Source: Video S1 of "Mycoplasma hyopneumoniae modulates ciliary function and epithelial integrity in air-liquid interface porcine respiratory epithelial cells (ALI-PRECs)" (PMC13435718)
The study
The authors grow primary tracheal epithelial cells from 6-week-old pigs on transparent transwell inserts at an air-liquid interface for about 4 weeks, so that they form a differentiated, ciliated layer. They then inoculate the cultures with the bacterium Mycoplasma hyopneumoniae (Mhp) strain 232, a pig respiratory pathogen, and follow them over time.

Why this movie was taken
It belongs to the test of how the cultures respond to different doses and exposure times. Six greyscale transmitted-light panels, unstained, at 72 h post-inoculation. Left column: mock-inoculated, with infection medium (top) or Friis medium, the bacterial growth medium (bottom). Middle and right columns: Mhp at the dose labelled 10^7 CCU/ml (color-changing units; 10^7.84 in the text), left on the cells for 2 h (middle) or 5 h (right) and then washed off; two panels each. What distinguishes the upper and lower Mhp panels is not stated. The views differ between the first and last frames, so the fields probably shift during the movie. No clock or scale bar is visible.

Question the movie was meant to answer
What does the surface of the cell layer look like in mock-inoculated and Mhp-inoculated cultures, and does the medium or exposure time matter?

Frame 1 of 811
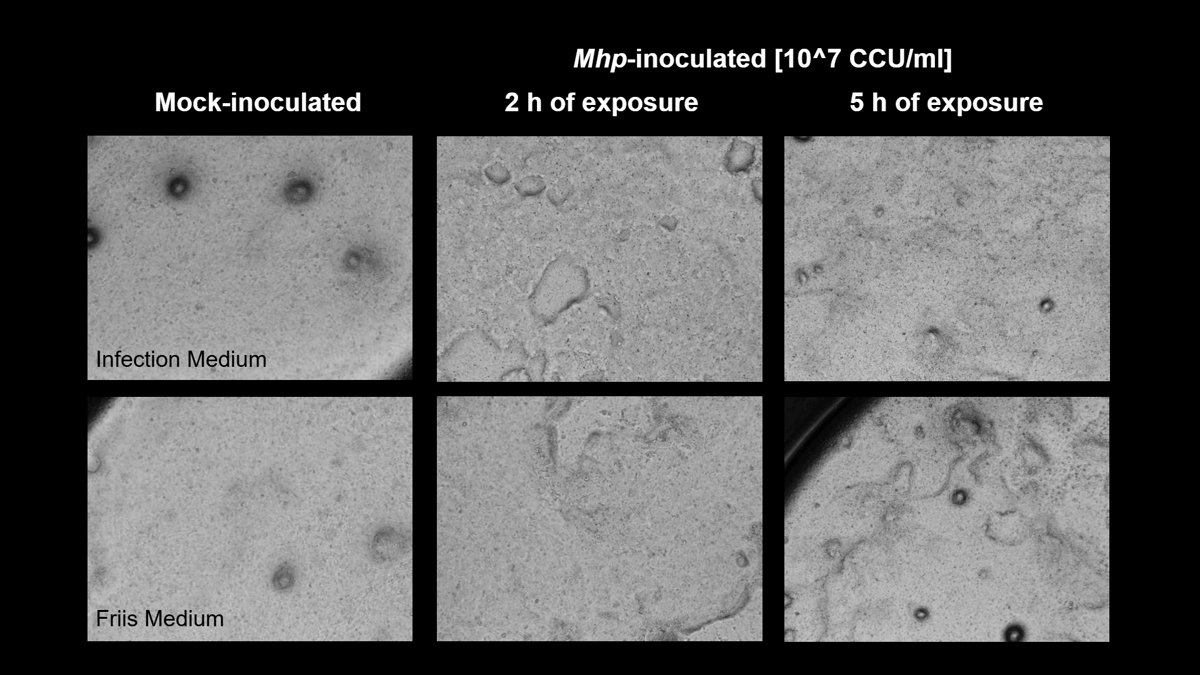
Each insert carries a pseudostratified airway epithelium rebuilt from pig trachea. In such cultures, basal cells renew the layer, secretory cells supply mucus, and ciliated cells beat to move it, while tight junctions seal the apical surface. M. hyopneumoniae lacks a cell wall and is known from other work to bind cilia through adhesins such as P97, then cause ciliary stasis, loss of cilia and epithelial cell death [PMC5835332]. The experiment asks whether 2 or 5 h of contact is enough to leave a changed surface 72 h after inoculation, and whether bacterial medium alone could do so.

The mock-inoculated layers look largely continuous in both media: a fine, even grain interrupted by a few rounded, partly out-of-focus bodies, probably raised cell mounds or mucus. Friis medium alone has therefore caused no obvious disruption in this field. All four Mhp-exposed layers are less uniform. After 2 h of exposure, sharply bordered, smoother patches interrupt one layer; these may be gaps where cells detached, exposing the insert, but mucus sheets or lifted epithelium could look similar. The second 2 h layer is even over most of its field, but it has a lobed defect with speckled ground and a partly thickened margin, and a dark, thick border crosses one corner. After 5 h, one field has winding folds or strands and the other is milder, so a dose-time trend is not yet clear. The bacteria are too small to identify here, and a still frame cannot show whether cilia beat.

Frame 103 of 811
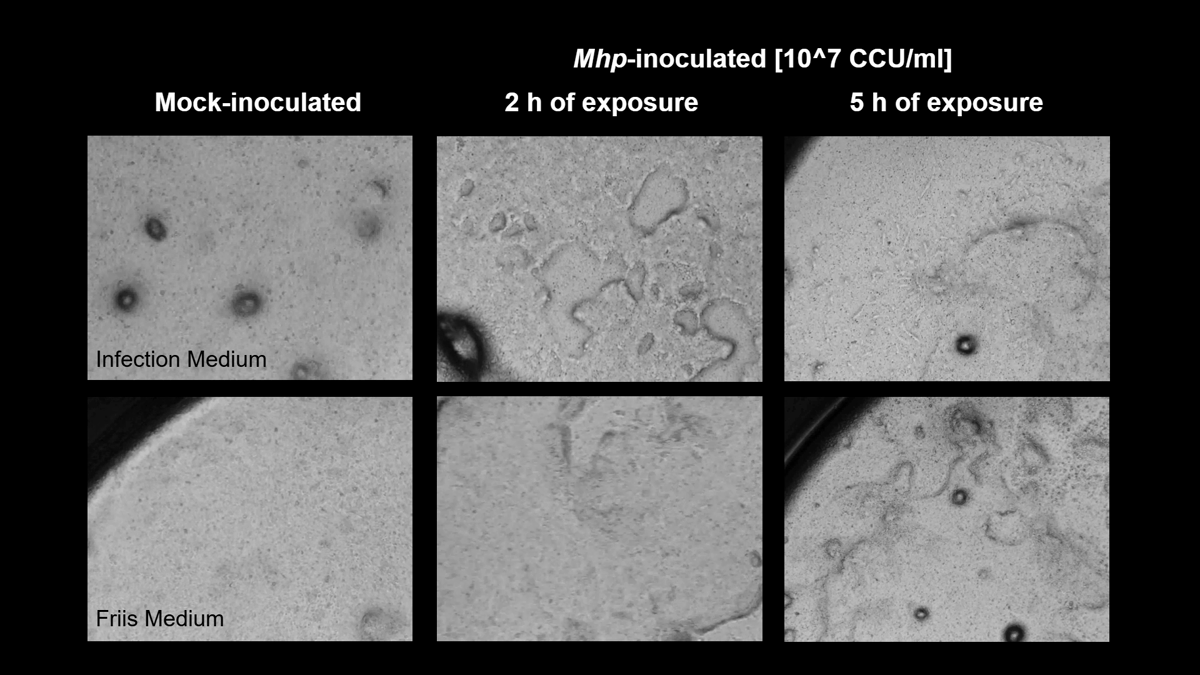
None of the cultures visibly remodels over this interval; four of the six layers slide past as the field is moved, bringing new parts of the same epithelia into view. In the 2 h culture with sharply bordered patches, the large patch keeps its outline and its spacing from its neighbours. That fits defects fixed in the layer, probably where cells have detached, and argues against free-floating mucus, though mucus stuck to the surface would move the same way. The newly seen area holds more patches, some with lobed, scalloped borders, perhaps formed when smaller gaps merged, so the damage is not confined to one spot.

The milder 5 h culture also has a long curved fold or ridge near the insert edge, so its apparent mildness partly depended on the field chosen. Both mock layers stay finely grained and continuous in their new areas, and their rounded bodies move with the sheet, as attached mounds would. Friis medium still shows no obvious damage.

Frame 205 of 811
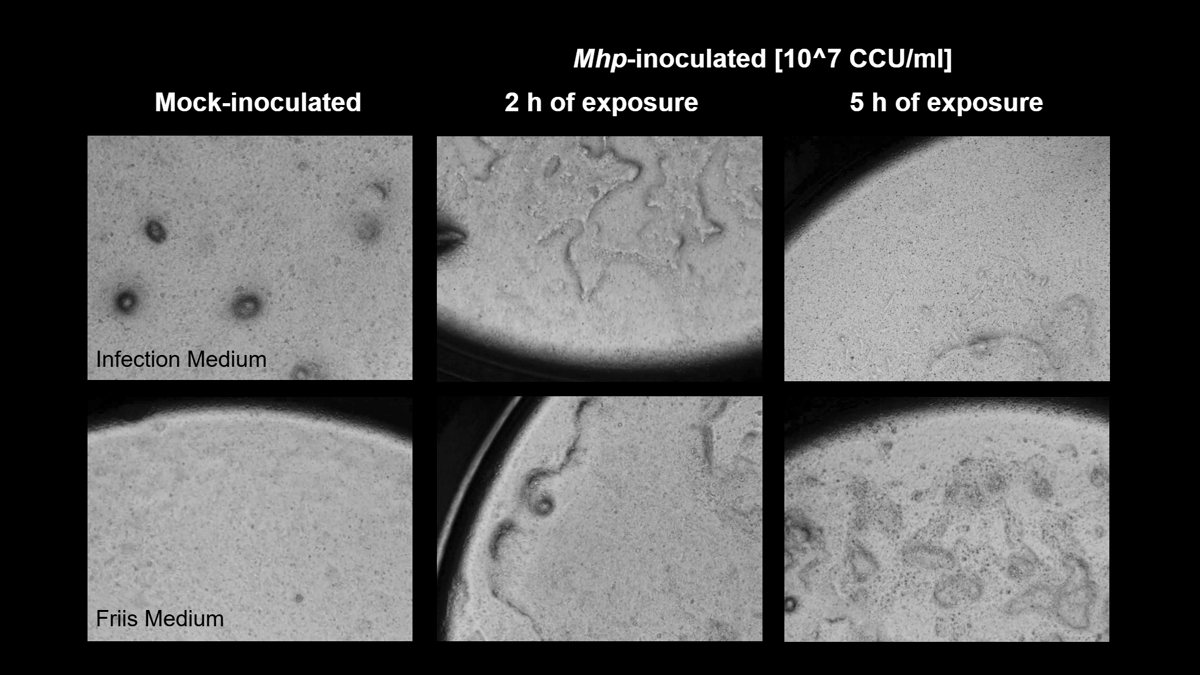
The 2 h cultures now look like epithelial sheets that have come away from their support, although nothing tears or retracts during this interval; new regions come into view and known defects keep their shapes. In the second 2 h culture, which already had a lobed interior defect, a wavy border runs alongside the insert wall and curls into a scroll-like knot. A cohesive sheet that loses its anchorage would roll like this, probably because actomyosin tension pulls through intact cell-cell junctions. In the first, the lobed patches give way to a broad smooth zone near the rim, crossed by jagged borders, which strengthens the case for cell loss, though adherent mucus remains possible.

One 5 h culture has many closed, loop-bordered patches among dark specks, perhaps shed cells or debris. The other is mostly even right up to the rim, apart from the curved fold and a scatter of short, thin rods just beyond it, so longer exposure is not uniformly worse. The Friis mock layer is also even at its rim, which argues against a simple edge effect. The infection-medium mock shows the same field; only the corner of its rim seen at the start has been sampled so far, and that showed no free edge.

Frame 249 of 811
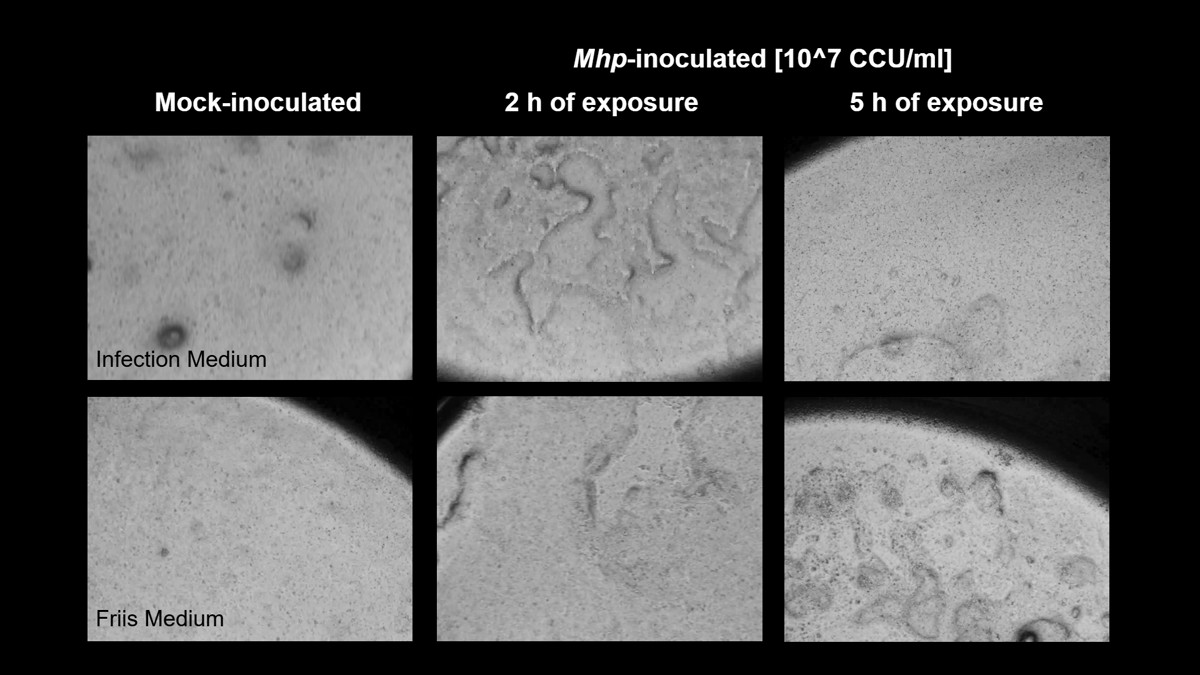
None of the layers visibly tears, retracts or reseals; the fields move again, and the defects keep their shapes as they travel with the sheet. That suits damage already done by 72 h, held in place where surrounding cells remain anchored.

The second 2 h culture brings its interior defect, present since the first frame, back toward the centre of view: a lobed area of coarser, speckled ground within even epithelium, its border thickened in places, perhaps where a free edge has folded back. It superimposes on its first appearance, so this layer is not only peeling from the insert wall; adhesion has probably also failed locally, although which side of that border is bare is uncertain. In the first 2 h culture, the lobed borders reappear unchanged. The heavily affected 5 h culture has more closed patches and a dark, arched fold, while its sister stays mostly even.

The infection-medium mock briefly shows a corner of its rim with no obvious peeling, though that is a small sample. Friis-medium epithelium remains continuous along a longer stretch of wall.

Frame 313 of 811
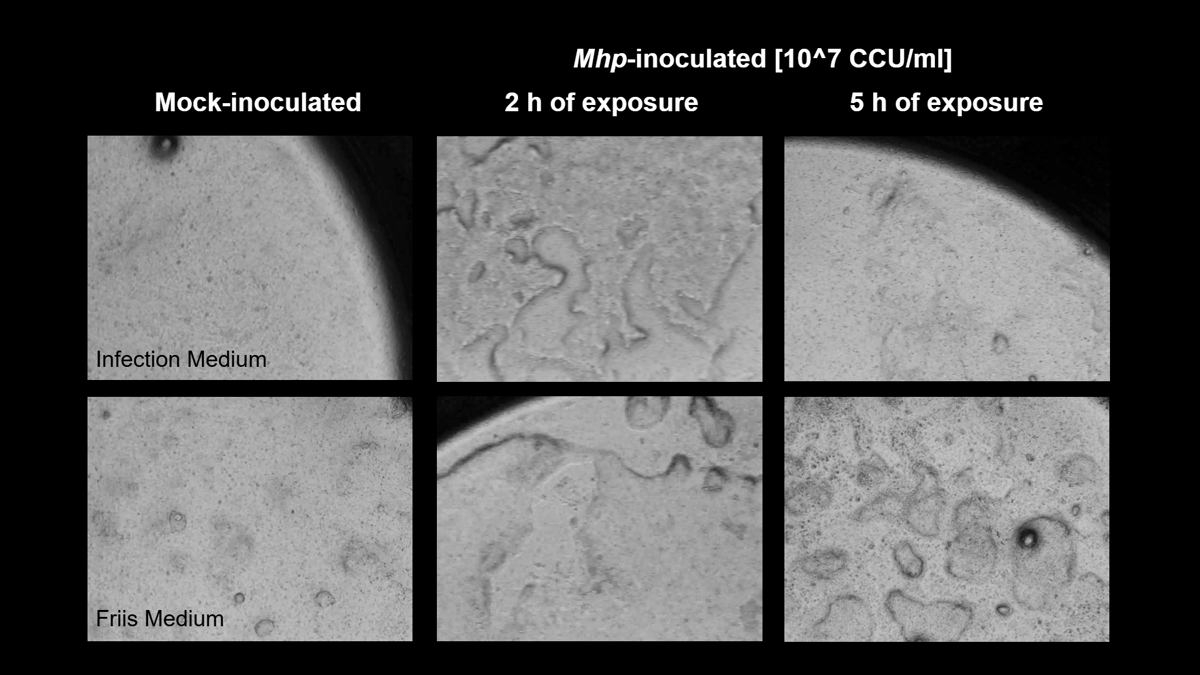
The epithelia again hold their shape while the fields move, but the new areas sharpen the comparison. In the second 2 h culture, the wavy border extends along the insert wall. The grained sheet lies on its inner side, and a smoother strip with a few lobed, dark-edged islands lies toward the wall. This is best read as a free edge pulled back from the rim, leaving probable bare membrane with cell remnants or curled fragments. The interior defect tapers toward that edge, so the two losses of adhesion may be connected.

The infection-medium mock now shows a long, even rim without a free edge, so neither medium alone reproduces this peeling in the areas sampled. Friis-medium epithelium does carry small rings and faint mounds, so such rounded structures are not by themselves a sign of infection. Some loops in the heavily affected 5 h culture could be similar mounds or cysts, but its larger, angular outlines have no mock counterpart here. Its sister shows only a local wrinkle and faint loops.

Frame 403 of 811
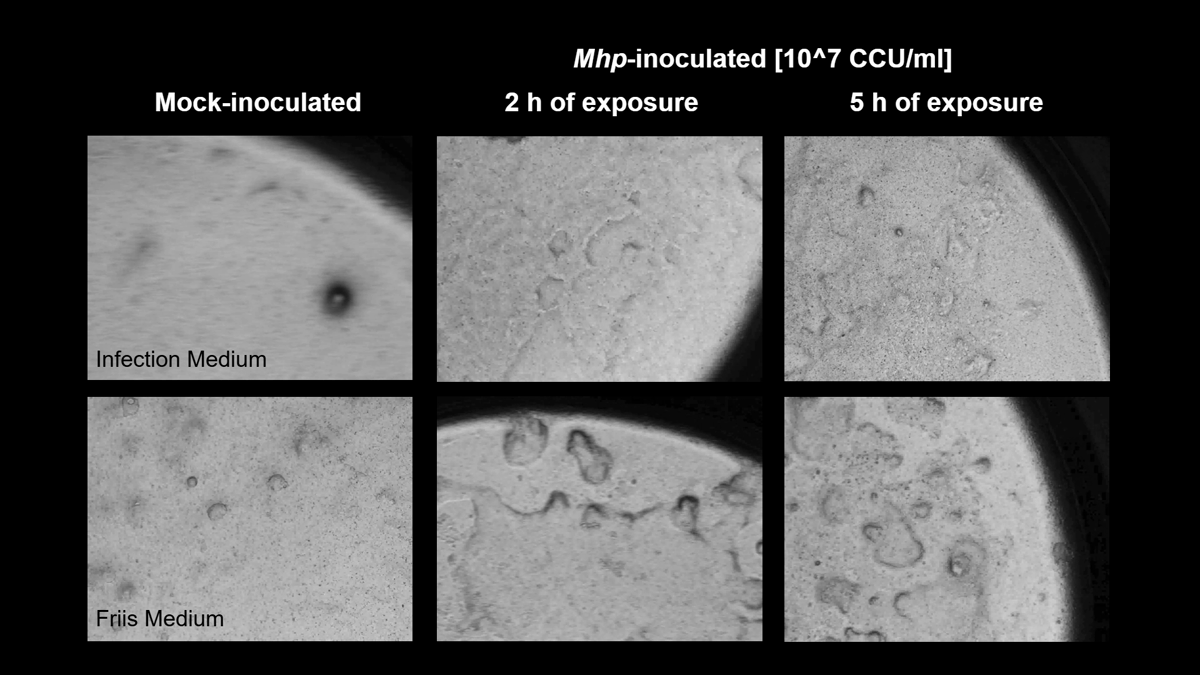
The 5 h epithelium that looked nearly intact is also damaged, but in smaller, scattered spots. As its field moves inward from the rim, the even grain gives way to a coarser, speckled area with short creases and small irregular outlines. Cells there have probably been shed or loosened piecemeal, so my "mostly even" reading was a sampling effect. Its sister carries larger scalloped and closed patches close to the rim, yet the strip along the wall stays even, unlike the peeled rim of the second 2 h culture.

That 2 h layer's free edge continues alongside the wall, with dark knobs that suggest local curling between stretches still held down. In the first 2 h culture, the long borders break into short arcs and small islands, perhaps a less advanced margin of loss. None of these edges visibly moves.

Both mock layers remain without large borders, although motion blurs the infection-medium field. Its dark round body resembles one in the 5 h culture, so that structure is not specific to infection.

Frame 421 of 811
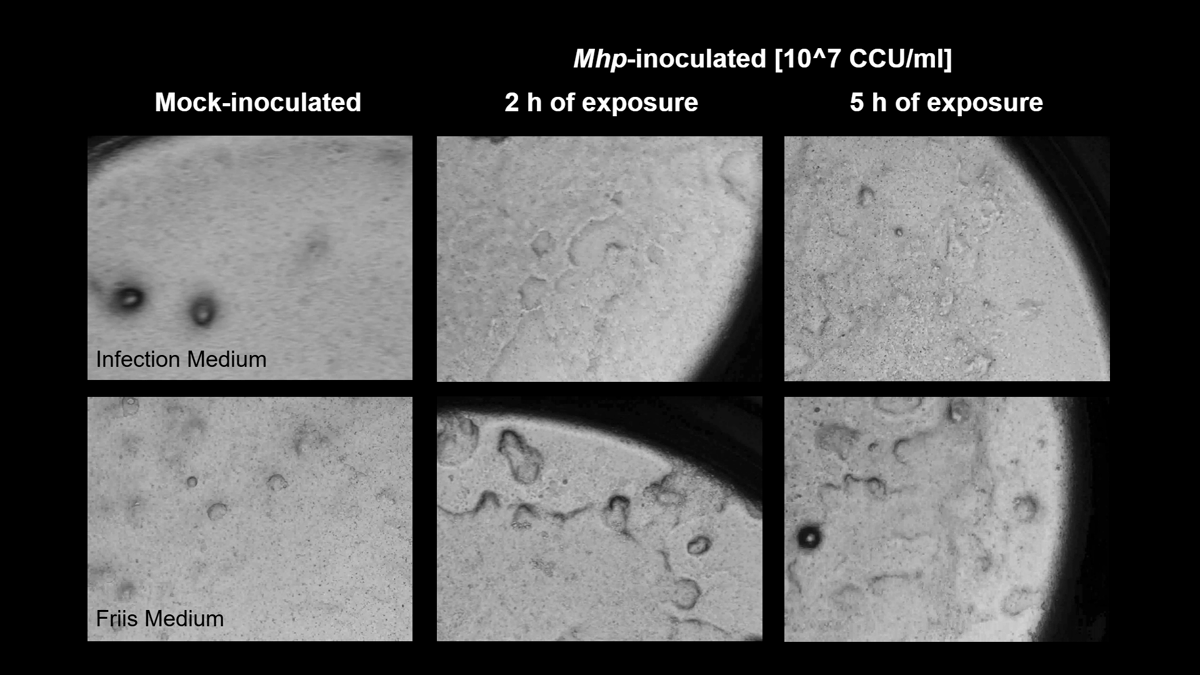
Tissue loss in the heavily affected 5 h culture now looks more like the rim peeling of the second 2 h layer than I judged. As its field moves along the wall, a faint, ragged boundary comes into view roughly parallel to the rim, separating a greyer sheet with short curled creases from a paler strip along the wall. That strip, which I called even and spared, may instead be thinned epithelium or bare membrane, though brightness alone cannot settle it. If so, 2 h of contact and 5 h of contact can end in a similar loss of anchorage.

The second 2 h layer's free edge is not a simple ring: farther along the wall it breaks into short segments and loops, and part of it turns inward. No edge visibly retracts.

A dark, bright-centred sphere in the 5 h culture resembles those in the infection-medium mock. They travel with their sheets, so they are probably adherent droplets, bubbles or cysts rather than infection damage.

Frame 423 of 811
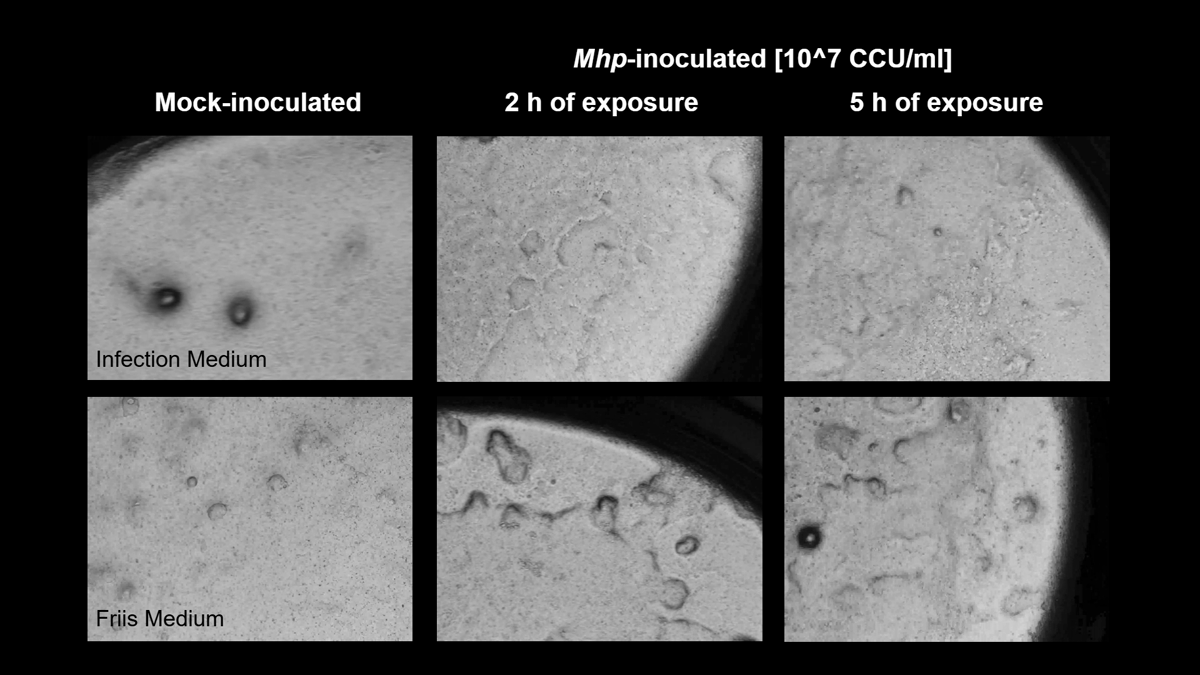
None of the epithelia visibly changes over this very short interval. Four fields slide, while the Friis-medium mock and the heavily affected 5 h culture stay put and keep every outline, so there is no sign of active peeling or resealing.

The milder 5 h layer is the informative one. Its hooked crease, small ring and irregular outlines keep their spacing as they travel, and a coarse granular patch moves with them, so the grains are probably attached, perhaps rounded or loosened cells or adherent mucus and debris. The finer specks around the patch fade only because of motion blur; this is not clearance.

These defects form a loose band roughly following the insert wall, with a smoother strip outside it. This refines my "scattered spots" reading: its damage may be a weaker, broken version of the rim-parallel loss in its sister, though bare membrane is unproven.

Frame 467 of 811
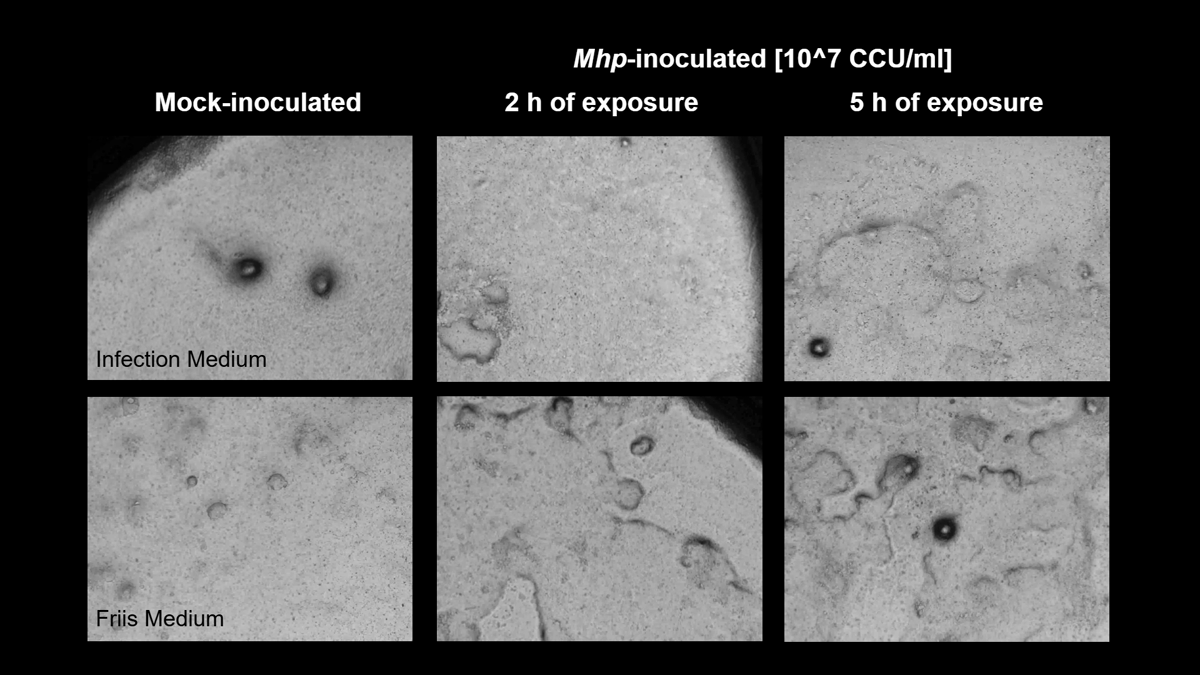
Epithelial loss in the heavily affected 5 h culture is not confined to the rim. As its field moves inward, winding borders and closed, scalloped outlines fill the interior, so anchorage has probably failed at many separate points, with the remaining cells still joined in sheets. No border moves relative to its neighbours.

In the first 2 h culture, a sharply lobed, smoother patch appears beside a cluster of coarse grains, while the sheet between it and the wall is largely even. Grains gathered next to a probable gap suggest rounded or loosening cells, and they support that reading of the milder 5 h culture's granular patch, though mucus or debris could look alike. That milder layer is now back at its long curved fold, which has kept its shape.

The second 2 h layer's free edge, which I said turned inward, mostly follows the curving wall at a greater distance; a separate tongue-shaped outline marks another possible gap farther in. Infection-medium epithelium remains continuous around its two adherent dark bodies, but bumpy, grey material, probably piled-up cells or mucus, clings along one stretch of its wall. A rough rim can therefore form without bacteria. The Friis field is unchanged.

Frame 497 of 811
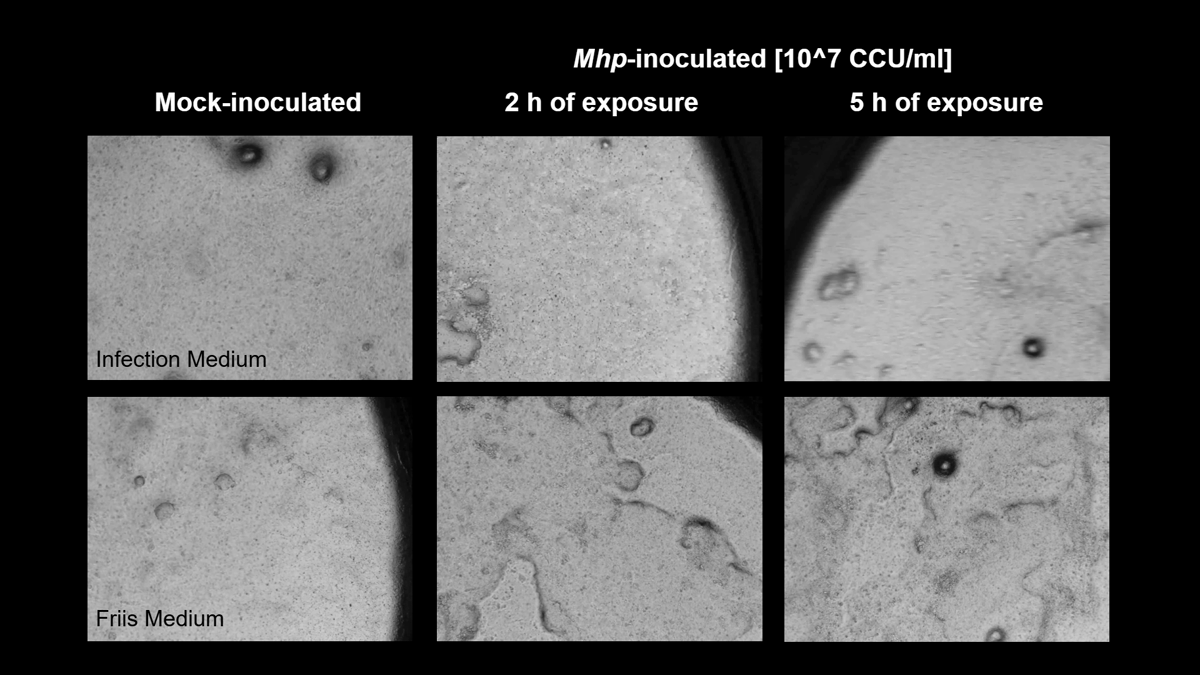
Outside its long crease, the milder 5 h culture may have lost its sheet-like organisation, but nothing there has changed since this place was first in view. The crease is the curved fold seen near the start. As the field moves from it toward the wall, short, rod-like outlines lie in the same places as before, some fanning around a small granular cluster. They are long for single epithelial cells, about 1-2% of the insert's width, or roughly 0.1 mm if this is the 24-well insert type used for these cultures elsewhere [PMC8694173]. They could be well-spread, spindle-shaped cells on exposed membrane; fine wrinkles in a loosened sheet or mucus strands are at least as possible. They are sharp while the field is still; the streaks in the latest view are motion blur. The strip is not cleanly bare, since ring-shaped bodies lie close to the wall.

The first 2 h layer stays even up to this stretch of wall, so its rim loss is patchy. Infection-medium epithelium is continuous farther inward, and the Friis layer reaches its wall without a free edge. No border in any culture visibly advances or retracts.

